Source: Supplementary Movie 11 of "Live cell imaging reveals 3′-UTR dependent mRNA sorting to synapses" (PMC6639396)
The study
The authores follow reporter mRNAs in dendrites of living cultured rat hippocampal neurons, and test what the Rgs4 3′-UTR, neuronal activity and the RNA-binding protein Staufen2 do to their transport.

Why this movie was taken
It belongs to the single-spine stimulation experiment. An 18 DIV neuron expresses the MS2+Rgs4 3′-UTR reporter mRNA, tdMCP-GFP (binds the MS2 stem-loops, so reporter mRNA granules appear as GFP spots) and tdTomato (fills the cell; used to measure spine size). Two-photon imaging; caged glutamate was released next to one dendritic spine by 30 pulses at 0.5 Hz. Two stacked panels in inverted grey (signal is dark): top apparently GFP, bottom apparently tdTomato (not labelled). The red dot marks the uncaging spot; green arrowheads mark examples of reporter granules. Printed clock from -7 to 59 min; negative is before uncaging. Protocol intervals lengthen from 30 s to 5 min, and playback speed varies. Scale bar 5 µm.

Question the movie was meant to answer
Does local glutamate release at one spine change the number or position of reporter mRNA granules in the nearby dendrite, or the spine's size?

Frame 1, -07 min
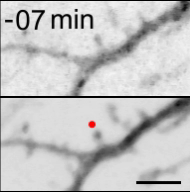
A hippocampal dendrite forks here, its thicker stretch (probably the side nearer the soma) giving off one thin and one stouter branch, with spines along the shafts. Each spine typically holds an excitatory synapse: a head with glutamate receptors and actin, joined to the shaft by a thin neck that confines much of its signalling. In other work, dendritic mRNAs travel packaged with RNA-binding proteins, moved along microtubules by motors and pausing between runs, so active synapses could capture them for local translation. The Rgs4 3′-UTR supplies the localisation signals tested here.

The experiment will release glutamate beside one spine near the fork. Repeated pulses can open NMDA receptors and admit calcium, which may enlarge the head through actin remodelling and might also halt or recruit passing granules.

This is the unstimulated baseline. tdTomato fills the shaft fairly smoothly and shows the target spine with a small, compact head. tdMCP-GFP is patchier: a compact, strong spot in the stouter branch is the clearest candidate granule, with weaker clumps in the thick shaft and thin branch. The faint GFP in the target head is probably unbound coat protein, since tdTomato fills it too. One frame cannot show which granules are moving or anchored.

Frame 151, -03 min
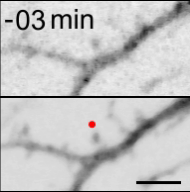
The neuron is moving reporter mRNA before any glutamate is released, so mobility is part of the baseline. The strong tdMCP-GFP granule in the stouter branch stays nearly in place at first. Between about -5 and -4 min it shifts roughly 1–1.5 µm toward the fork, then stops or slips back slightly. The tdTomato-filled fork hardly moves during that step, so the granule is travelling within the dendrite.

This stop-and-go pattern fits short motor-driven runs between pauses. Because dendritic microtubules have mixed polarity in other work, either dynein or a kinesin could carry it. The step is probably somaward, if the thick shaft leads to the soma. GFP clumps in that shaft also rearrange, but at this sampling they cannot be followed individually.

The target spine keeps a small head, with no sustained growth. A long thin protrusion nearby bends and changes shape, probably through actin remodelling, although a focus shift could contribute.

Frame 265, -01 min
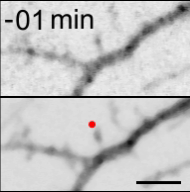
The strongest granule is now in a pause. Since its step toward the fork, the tdMCP-GFP spot in the stouter branch has kept its place relative to the fork, and the small displacement it shows is shared by the tdTomato-filled dendrite. It may be tethered or between motor runs. Its softer outline probably reflects focus rather than granule disassembly.

Elsewhere, a compact GFP spot stands out in the thin branch by -1 min, and another near the far end of the thick shaft from about -2 min. Neither has an equally sharp tdTomato counterpart, so both are plausible reporter granules, though arrival cannot be told from coming into focus. The strong GFP patch at the shaft's bend does coincide with dense tdTomato, so much of it may simply be cytoplasmic volume.

The target spine looks longer and more tilted, with its neck now visible in both channels. Without glutamate release, this is spontaneous actin-driven motility or a focus change, and it sets the variation that any later growth must exceed.

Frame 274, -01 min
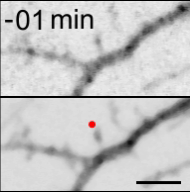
The neuron shows no change here: the clock still reads -01 min and both channels look identical, down to the background noise, so this is the same image held rather than a second observation. It therefore adds no evidence that the granules are anchored, and the pause of the strongest one is no better supported than before.

It does fix the last state seen before glutamate release. tdMCP-GFP marks candidate reporter granules in the stouter branch just past the fork, in the thin branch and toward the far end of the thick shaft, with none resolved at the base of the target spine. The spine itself is slim and tilted; its tdTomato-filled head is still about 1 µm across and sits roughly 2 µm from the shaft, tapering toward the uncaging spot, whose mark hides whatever lies directly beyond the tip. A stimulation effect would have to appear as a granule arriving or stopping near that base, or as lasting head enlargement, beyond the spontaneous movements already seen.

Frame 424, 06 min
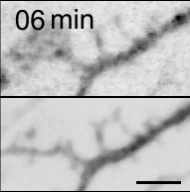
The stimulated spine has sent out an extension beyond its head after glutamate release, without the head itself enlarging. A compact swelling about 1 µm wide, still roughly 2 µm from the shaft, is probably the original head. Beyond it tdTomato now fills a process ending in a T-shaped tip about 4 µm from the shaft, already there at 2 min; by 6 min the tip is forked, one arm reaching toward the neighbouring long protrusion. Such actin-rich spine head protrusions form within minutes of glutamate or plasticity stimuli in other hippocampal preparations (PMC3656002). The uncaging mark may have hidden part of it beforehand, and refocusing between -1 and 2 min contributes, since neighbouring spines also changed, some sharper and one fainter.

Reporter granules keep redistributing. The strong tdMCP-GFP spot just past the fork is already gone at 2 min. A spot lies about 2 µm farther down the stouter branch from 2 to 4 min and weakens by 5–6 min; this may be the same granule moving away from the fork. None settles visibly at the target spine's base, so capture is not yet supported. The GFP haze around the thin branch appears all at once by 2 min without a tdTomato counterpart and probably lies outside this dendrite.

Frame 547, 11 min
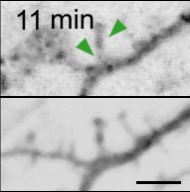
The dendrite now brings reporter mRNA close to the stimulated spine. A strong pair of tdMCP-GFP spots appears at the thick shaft's bend at 10 min with no matching tdTomato spot, so it is probably granules rather than cytoplasmic volume. By 11 min the pair is gone and a compact spot lies just under 1 µm from the spine's base on the bend side. A granule may have run some 3 µm from the bend in a minute, but a weaker spot already lay about 1.6 µm from the base at 10 min and could simply have stepped closer. A second spot, about 1.5 µm away where the thin branch leaves the fork, was there at 10 min and has not moved. Capture would require them to stay.

The spine is remodelling too. The extension beyond the head loses its forked tip and ends in a rounded bulb about 4.5 µm from the shaft, probably through actin, and no arm now reaches the neighbouring protrusion. The original head below it brightens in tdTomato by roughly a third over its pre-uncaging mean at 10–11 min, a modest swelling that need not last. A compact GFP spot in that head at 10 min is sharper than any before uncaging, so entry of a granule into the spine is possible, though the head's own volume accounts for part of it.

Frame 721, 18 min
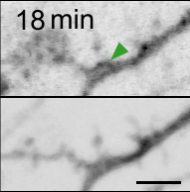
The dendrite probably brings a reporter granule to the mouth of the stimulated spine, but only briefly. The tdMCP-GFP spot on the fork side of the base is gone by 12 min and the bend-side one is weaker, as a new one appears where the neck meets the shaft. It stands out most clearly at 13 min, when tdTomato is stronger in the head than at this base, so local volume alone does not explain it. The signal lies along the lower neck at 14 min, is back near the shaft at 15 min and is barely above the shaft's texture at 16–17 min. This fits a short pause or weak tethering better than stable capture; at 18 min a GFP streak in the shaft below the spine, with a slightly denser end under the neck, could be newly arriving or dispersed granules. The strong GFP at the bend largely follows dense tdTomato.

The spine withdraws most of its extension: the bulb at its tip fades by 12 min, leaving the original head, still about 1 µm wide, with a faint wisp beyond it. The head stays brighter in tdTomato until about 15 min and is back to its pre-uncaging level by 16–18 min. Actin-driven retraction or a focus shift could explain this, so the fuller look was a transient swelling and not lasting growth.

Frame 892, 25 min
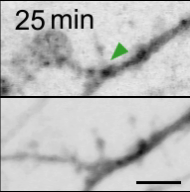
The dendrite now keeps reporter mRNA at the base of the stimulated spine for longer, although the granules there continue to rearrange. A compact tdMCP-GFP spot sits under the neck at 19 min, softens at 20 min and is strong again at 21 min. By 22 min a second spot lies about 2 µm toward the bend, and at 23 min a string of spots runs from base to bend. At 24–25 min a strong clump remains in the shaft below the spine, with a weaker spot at the root of the thin branch at 25 min. tdTomato shows no matching clump, so this is granule signal rather than local volume. The stretch around the fork also holds about twice as many distinct spots as before uncaging.

Signal in every image for six minutes strengthens the case for local retention over the single brief pause seen earlier; what causes it is not reported here. Motors may be delivering granules from the bend while tethers, or the actin patches that stall other cargo at spine bases (PMC6669925), slow them, but exchange, splitting and focus changes cannot be separated at one image per minute.

The spine's head is no larger than before uncaging and carries only a thin wisp beyond it, so granule accumulation here does not track spine enlargement.

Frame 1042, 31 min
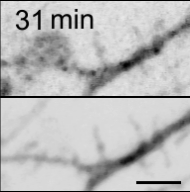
The dendrite loses the reporter granules it had been holding under the stimulated spine, so that retention lasted minutes and did not become stable capture. At 26 min compact tdMCP-GFP spots still sit below the spine, at the root of the thin branch and in the stouter branch. At 27 min the one below the spine persists, while the thin-branch spot has faded and a very strong one lies about 2.5 µm away in the stouter branch. By 28 min the base holds only diffuse signal, although tdTomato still shows the shaft there, so motors have probably carried the granules off or they have dispersed; a focus change could contribute.

Granule signal is now stronger toward and beyond the bend. A spot about 2.5 µm from the base at 30–31 min overlaps dense tdTomato, so part of it may be volume, but one past the bend lacks a match and looks paused. At 31 min a compact spot is again visible at the thin branch's root, just over 1 µm from the base.

The spine keeps a head about 1 µm wide with a slim extension that comes and goes, without lasting enlargement. GFP spots in its head at 26–27 and 30 min coincide with tdTomato, but GFP there is somewhat higher relative to tdTomato than before uncaging, so brief granule entry is possible though unproven.

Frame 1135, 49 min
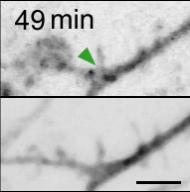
The dendrite brings reporter granules back to the stimulated spine after a gap, so the neighbourhood seems to be revisited rather than permanently occupied. In the image shown from 35 to 39 min the base holds only diffuse tdMCP-GFP, while a strong spot lies several µm out along the thin branch, at the edge of the extraneous haze. At 40 min that spot has given way to weaker ones along the thin branch and signal is concentrated near the bend, with nothing compact at the base. By 45 min granules flank the spine: a compact spot at the thin branch's root, about 1.4 µm from the base, and an elongated clump, possibly several granules, in the shaft about 1 µm away toward the bend. Neither has a tdTomato match. Motors may have supplied them from both directions, but the routes were not sampled.

The clock advances over held images, with new ones only at 35, 40 and 45 min, so 45–49 min does not show four minutes of anchoring. The spine's head now sits closer to the shaft, about 1.1 µm away, with no enlargement. Local retention remains plausible but its link to activity is unproven, because granules also paused here and there before uncaging.

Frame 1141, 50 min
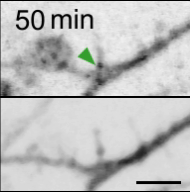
The dendrite now holds a reporter granule directly at the mouth of the stimulated spine. The elongated tdMCP-GFP clump on the bend side is gone, and the spot at the thin branch's root has shrunk to a weak remnant. Two compact spots appear instead, one where the neck meets the shaft and one about 2 µm below it in the fork. tdTomato is thin at that junction and denser in the head above, so local volume does not explain the upper spot. Either flanking pool lay less than 2 µm away, and short motor runs, clump splitting or both could have supplied it. Since 45 and 49 min were one image, this spans about five minutes and the route is unknown.

This return supports repeated visits with local pausing, but one time point cannot show anchoring. The spine is longer again, but only beyond its head: the swelling close to the shaft has the width and brightness the head had before uncaging, and a slender process now extends from it to about 4 µm. This suggests a renewed actin-driven protrusion, or refocusing, rather than head growth.

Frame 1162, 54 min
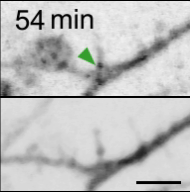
The neuron shows no new state here. From 50 to 54 min both channels look identical down to the background noise while the clock advances, so this is one image held between sparse acquisitions. The tdMCP-GFP granule at the mouth of the stimulated spine, the second one in the fork below it and the weak remnant at the thin branch's root therefore count as a single observation, not as four minutes of anchoring.

Before uncaging a granule moved about 1.5 µm within about a minute, and in another movie of this study, without uncaging, a granule passed through a fork and ran several micrometres within seconds. This granule could therefore have left and been replaced, or stayed tethered, without the sampling revealing it. A spot still at the neck's base in the next distinct image would favour longer retention, although exchange would remain possible, while its loss would fit the brief visits seen before. The unchanged spine likewise says nothing about whether its actin-based shape has stabilised.

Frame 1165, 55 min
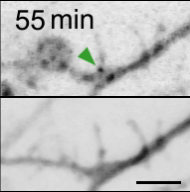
The dendrite still holds a reporter granule at the mouth of the stimulated spine in the first distinct image since 50 min. The tdMCP-GFP spot is as strong as before and lies where the neck meets the shaft, within about 0.3 µm of its earlier place, with no matching tdTomato density. Two images five minutes apart agree, which fits a local tether, but replacement by another granule is equally possible; the unbroken series from 19 to 27 min remains the better evidence for retention here.

The surrounding pool keeps moving. The granule in the fork is gone, and a strong spot now sits in the shaft about 1.3 µm toward the bend, possibly the same granule after a short motor run. Signal at the thin branch's root has broadened. Two GFP patches near the bend match tdTomato swellings, so they may largely be volume.

The spine keeps a small head close to the shaft, about 0.9 µm wide, while the slender process beyond it now reaches about 4.5 µm. Neighbouring protrusions also look clearer, so refocusing contributes, and lasting head enlargement remains unsupported.

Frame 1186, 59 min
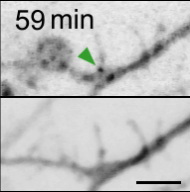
The neuron shows no new state: both channels are identical from 55 to 59 min, background noise included, so this is one image held to the end. The tdMCP-GFP granule at the stimulated spine's neck base and the stronger clump in the shaft toward the bend therefore remain a single observation, and about four minutes of apparent stillness says nothing about tethering.

Taken together, this dendrite had no strong granule at the spine's base before uncaging or for the first ten minutes after it, then repeatedly gained, lost and regained them there from about 11 min onward, with the longest unbroken stay from 19 to 27 min. That fits local tethers that slow motor-driven granules without holding them permanently. The delay leaves room for a slow signalling step but equally for chance, because granules also moved and paused during the six-minute baseline, so one spine cannot establish that glutamate caused the visits. The tdTomato-filled spine ends with a head no larger than before and a slender process beyond it, so granule visits here occurred without sustained head growth.

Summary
The dendrite carries reporter mRNA in tdMCP-GFP granules that alternate short runs with pauses, probably through microtubule motors and local tethers. Before uncaging, one granule in the stouter branch moved about 1.5 µm toward the fork (between -5 and -4 min) and then paused. For the first ten minutes after glutamate release no strong granule sat at the stimulated spine's base. Visits then became apparent: flanking it at 10–11 min, at the neck base at 12–15 min, under the spine in every image from 19 to 27 min, diffuse by 28 min, flanking again at 45 min, and at the neck base at 50 and 55 min. New images come only every five minutes after 31 min, so continuous occupancy late on is unproven. The stronger spots lacked matching tdTomato density, which argues against local volume. The spine's head kept its width of about 1 µm, with a modest tdTomato rise at 10–15 min, while a process beyond it appeared by 2 min, was largely withdrawn and grew out again by 50–55 min. Passing granules seem to be loosely retained near this spine without being anchored permanently.

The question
Partly answered. Granule position changed: no strong spot lay within about 1.2 µm of the base in any of the 11 images from -7 to -1 min or from 2 to 10 min, whereas strong spots lay there from 19 to 27 min and at 50 and 55 min (the 59 min frame repeats 55). Distinct strong spots around the fork numbered about one per image before uncaging and for 15 min after it, and about two at 18–27 min; splitting, merging and focus make this count approximate. The spine's head showed no lasting enlargement: it rose by about a third at 10–15 min and returned to its pre-uncaging level. The spine as a whole was longer from 2 min, through a process beyond the head. Causation is not shown: granules already moved and paused during the short baseline, the granule response began about ten minutes late, the focus shifted across the uncaging gap, and one spine without a mock-uncaging control cannot separate stimulation from chance. Chemical LTP has been reported to confine another mRNA, BDNF, beneath spines (PMC10914971), so activity-linked retention is plausible.

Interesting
First, the spine's tip jumped from roughly 2 to 4 µm from the shaft between -1 and 2 min, while a swelling matching the original head stayed about 2 µm out. The tip was T-shaped, then forked toward a neighbouring protrusion, then bulbous at 11 min, and withdrew by 12–16 min. This resembles spine head protrusions, filopodia-like processes seen after glutamate or chemical LTP (PMC3656002). Confidence is moderate, since focus changed and the uncaging mark hid the area just beyond the head beforehand. Z-stacks, an actin reporter, a presynaptic marker and mock uncaging would test this.

Second, granules gathered repeatedly at the fork and thin-branch root, beside the stimulated spine. Branch-point microtubules, or actin patches at spine bases that stall other cargo (PMC6669925), may slow granules regardless of glutamate; in another movie of this study a granule passed back and forth through a fork without uncaging. Confidence is low to moderate. Compare stimulated and mock-stimulated spines near and far from forks, with labelled microtubules and actin.

Third, a rounded, GFP-only body with internal spots was absent through -1 min, lay over the thin branch in the very first image after uncaging at 2 min, and stayed to the end with a slow further rise. Its abrupt arrival together with a shift of the whole dendrite suggests another cell, debris or autofluorescence brought into focus, though a response to the uncaging light cannot be excluded; confidence is low. Spectral imaging, glial markers and uncaging-free controls would distinguish these.

